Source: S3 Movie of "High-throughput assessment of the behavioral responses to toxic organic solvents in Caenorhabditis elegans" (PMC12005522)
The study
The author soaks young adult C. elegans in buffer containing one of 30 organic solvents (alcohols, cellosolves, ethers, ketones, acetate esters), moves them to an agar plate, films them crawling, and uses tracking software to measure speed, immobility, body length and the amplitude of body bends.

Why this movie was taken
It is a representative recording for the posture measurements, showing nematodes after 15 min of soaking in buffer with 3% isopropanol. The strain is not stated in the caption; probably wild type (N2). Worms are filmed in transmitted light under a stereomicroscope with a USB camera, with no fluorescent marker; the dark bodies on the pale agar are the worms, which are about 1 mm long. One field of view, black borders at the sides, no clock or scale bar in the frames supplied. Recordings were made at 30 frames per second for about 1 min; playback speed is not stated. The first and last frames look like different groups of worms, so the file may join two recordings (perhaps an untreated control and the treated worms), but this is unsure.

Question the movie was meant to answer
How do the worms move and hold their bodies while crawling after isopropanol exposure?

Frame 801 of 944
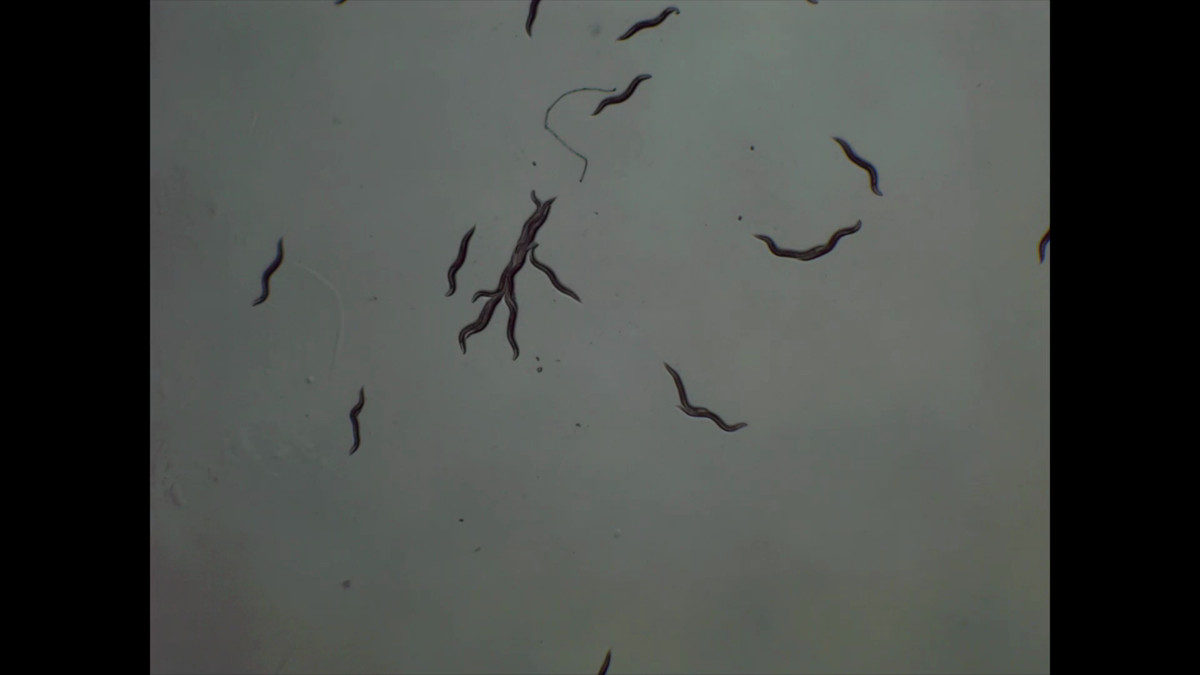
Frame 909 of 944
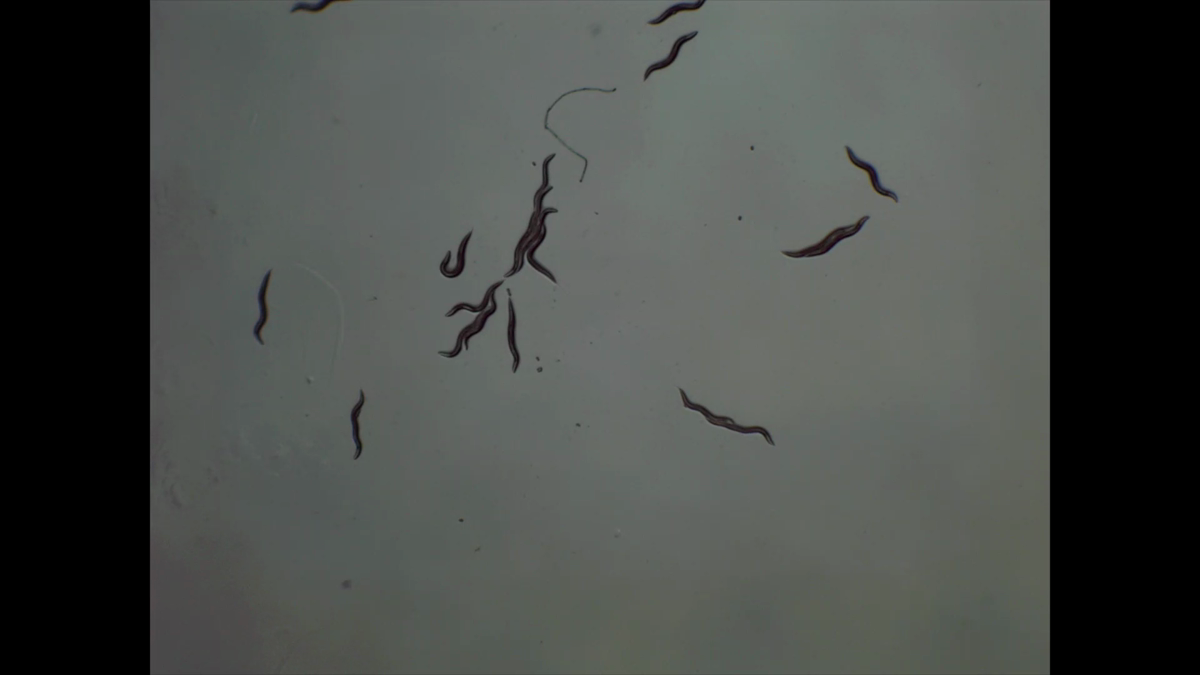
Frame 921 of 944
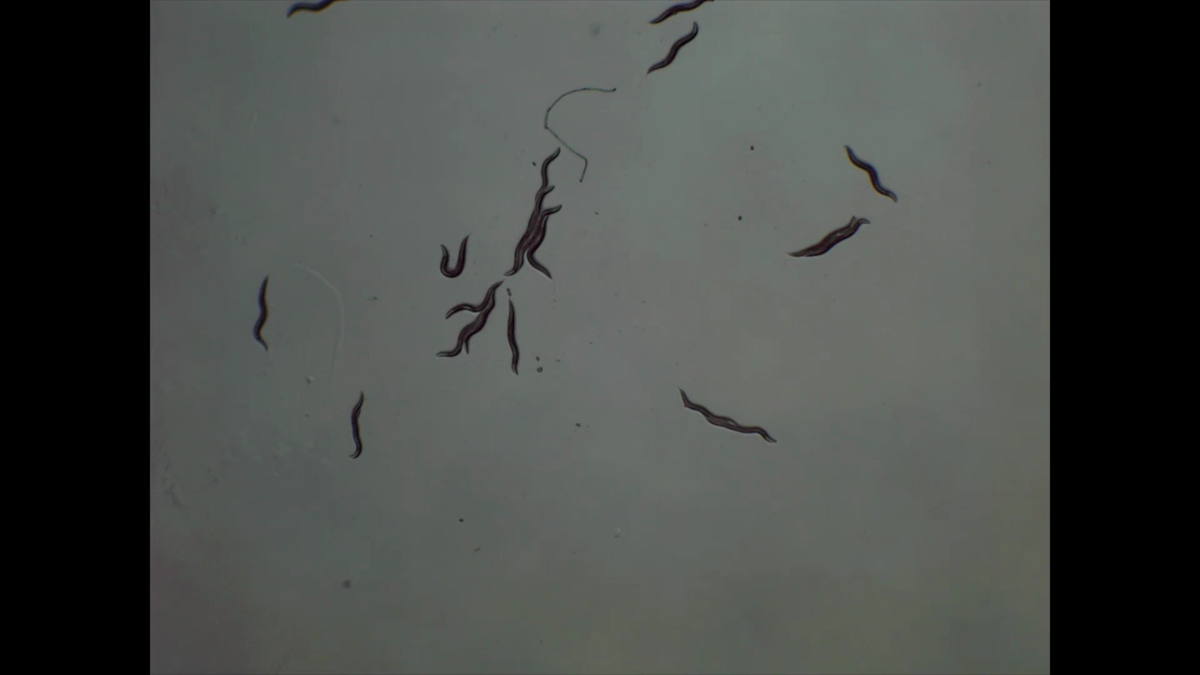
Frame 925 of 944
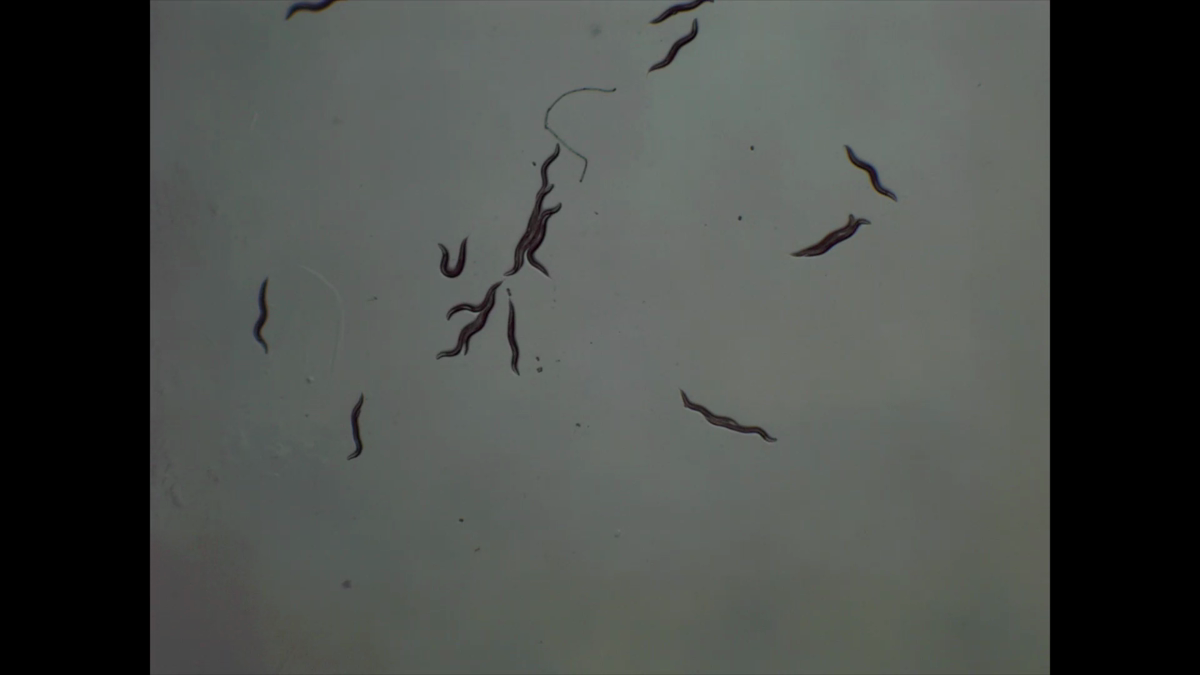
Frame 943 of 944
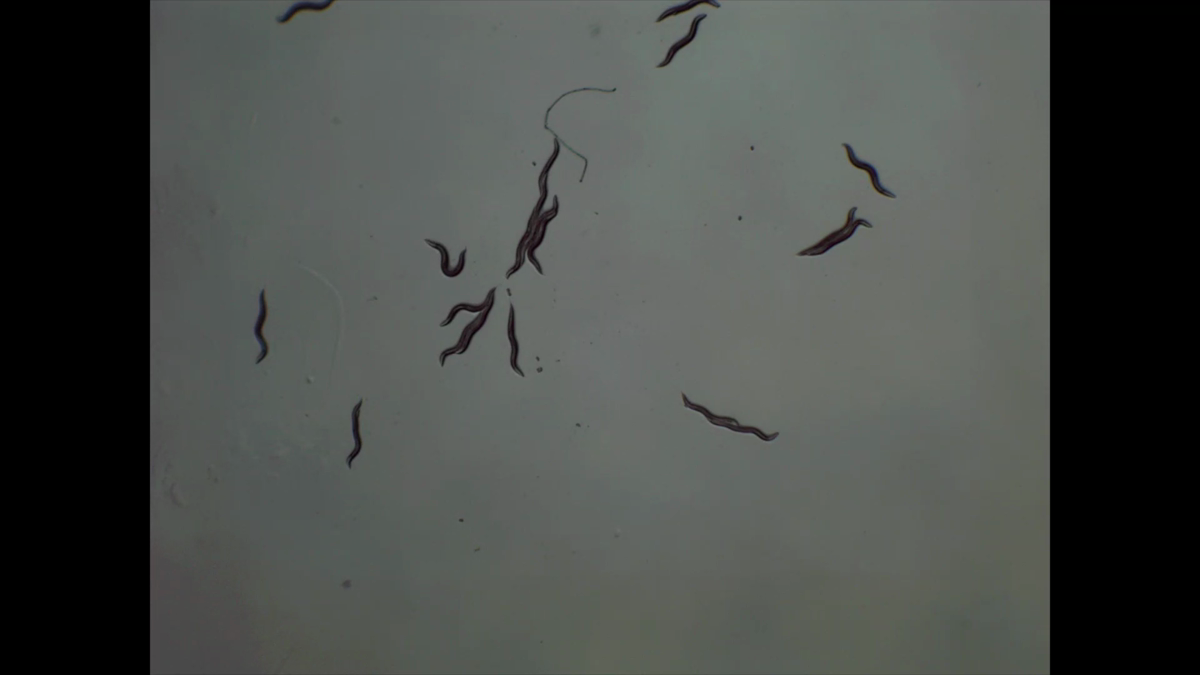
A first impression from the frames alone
A treated worm backs up and makes a deep turn after its leading end comes close to a protruding bundle member. This worm creeps toward its lower end for about 200 frames. By about 821-869 that end lies almost against a worm end sticking out of the bundle. It then backs slightly, folds the same end into a hook by 909, and slides through the bend by 943. Nose touch is known to trigger reversal, often followed by a deep omega-type turn, so this sequence may be a touch-evoked avoidance response surviving in an animal otherwise making shallow bends. If so, sensory input, command switching and strong one-sided contraction all still work, and shallow crawling is not a muscle ceiling. Actual contact is not resolved, and a spontaneous turn is possible.

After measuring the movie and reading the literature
A solvent-treated worm backs up and turns deeply
One worm soaked in 3% isopropanol backed up twice and then turned deeply, but its nose never visibly touched its neighbour, the first backing began about a quarter of a millimetre away, and three other worms that did run into neighbours did not back up, so touch is not shown to be the cause.

The tests that would settle the cause, controlled nose touch, touch-defective mutants and a measured spontaneous turning rate, cannot be run on this film. What follows shows what happened, not why.

C. elegans often changes direction by backing up and folding its head end round in a deep 'omega' turn. Nose touch can trigger this, but worms recently taken off food also do it unprompted. The first reader proposed that an isopropanol-treated worm did it because its nose met a neighbour.

The movement is real, in 1 of 18 treated single-worm tracks. The worm crept forward from frame 615 to about 797, its blunt head leading. From about frame 870 to 885 it backed by roughly 0.14 mm. It then folded the head end by up to 171 degrees, and the bend moved from one sixth to nearly two thirds of the way down the body before the film stopped. Peak bending, 8.9 degrees per pixel, is far above the usual 2.3-4.3 of treated worms.

The trigger is not supported. At frame 821 the gap was 24 pixels. The closest approach, frames 867-871, leaves 4-8 pixels (about 60-115 µm) of clear agar at every threshold, and the last narrowing came mostly from the neighbour. The worm had also reversed earlier, at frames 797-823, starting 17-18 pixels (about 0.25 mm) away. So 0 of its 2 reversals began with visible contact. In 3 of 3 inspected head-first contacts, chosen by eye, other treated worms slid in without backing. One isolated treated worm reversed with nothing near its head, and one untreated S5 worm made a deep head bend without contact.

Some results go the other way. Both reversals began at a local minimum of the gap, the second within a few frames of closest approach, and only that one led to a turn. Contact below the resolution remains possible. Reversal counts do not help: 7 in treated worms (4 from this worm), 1 in this movie's controls, 0 in S4 controls and 8 in S5 controls. I put a reversal not evoked by touch, probably spontaneous, at about 65%.

The modest remainder is that this one worm could still bend deeply, so the flattened crawl plotted in Fig 5C was not a muscle ceiling in it. The source paper, where read (Figs 1, 5, 9, S13 and reviewer response), does not discuss this. The sequence itself is well known, evoked and spontaneous, and ethanol-treated worms are known to reverse to tap, though less often. The event is ordinary behaviour.

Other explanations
1. Nose-touch avoidance, about 18%. For: timing of closest approach, both reversals at gap minima, heads pointing towards each other. Against: 4-8 px gap at every threshold, earlier reversal at 17-18 px, 3 of 3 inspected contacts without reversal. A hair-thin or out-of-plane contact is below this resolution.
2. Non-contact cue from the neighbour (water-film edge, residual solvent, secretion), about 11%. For: both reversals at gap minima on the bundle side. Against: no film edge is resolved, the bright rim is on every worm, and other worms run into bundles. Untested.
3. Isopropanol raising reversals, about 5%. For: 7 direction changes in 114.5 worm-seconds treated against 1 in 98.8 control of the same movie. Against: 4 of the 7 are this worm, and S5 controls have 8 in 85, S4 controls 0 in 86.
4. Tail curling, tracking error or splice, about 1%: against it are head shape, direction of travel and smooth frame-to-frame movement.

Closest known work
Nearest opened: PMC12157217 (passages): worms on 400 mM ethanol still reverse to plate tap, with lower probability, shorter duration and higher speed. Same: mechanically evoked reversal surviving a short-chain alcohol. Differs: ethanol, tap, turn not examined in the passages read. Left as new: only one isopropanol-treated worm making a deep turn of unknown cause.
PMC3614513 (passages): anterior touch gives reversal then a deep ventral omega turn; short reversals mostly give shallow bends, long ones omega turns. Same: order of reversal and turn. Differs: controlled touch, no solvent. This worm's short reversal followed by a deep turn is not the commonest touch-evoked pattern there.
PMC5030097 (passages): evoked escape as pause, reversal, omega turn, and also spontaneous deep omega and delta turns off food. Differs: untreated worms.
PMC2729924, PMC3145979 (search results only, a check, not opened): nose-touch reversal circuits.

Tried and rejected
Contact at lower thresholds: none closed the gap. Hooked end as tail: rejected. Excess of reversals in treated worms: inconclusive; direction changes were main treated 7 in 114.5 worm-s, main control 1 in 98.8, S4 control 0 in 85.9, S5 control 8 in 85.1. Deep-bend counts: the main control's 6 events fit a worm that is curled (track at 291,415; lowest straightness 0.42), and butanone and THF worms have deep bends as crawling posture, so these are not comparable turns. The 8.5 deg/px value at frame 605 in another treated track was not inspected: it could be a second strong bend or an edge or contact error. The first tracking script gave no output and was rerun. Not every head contact was scored, because bundled worms cannot be separated.

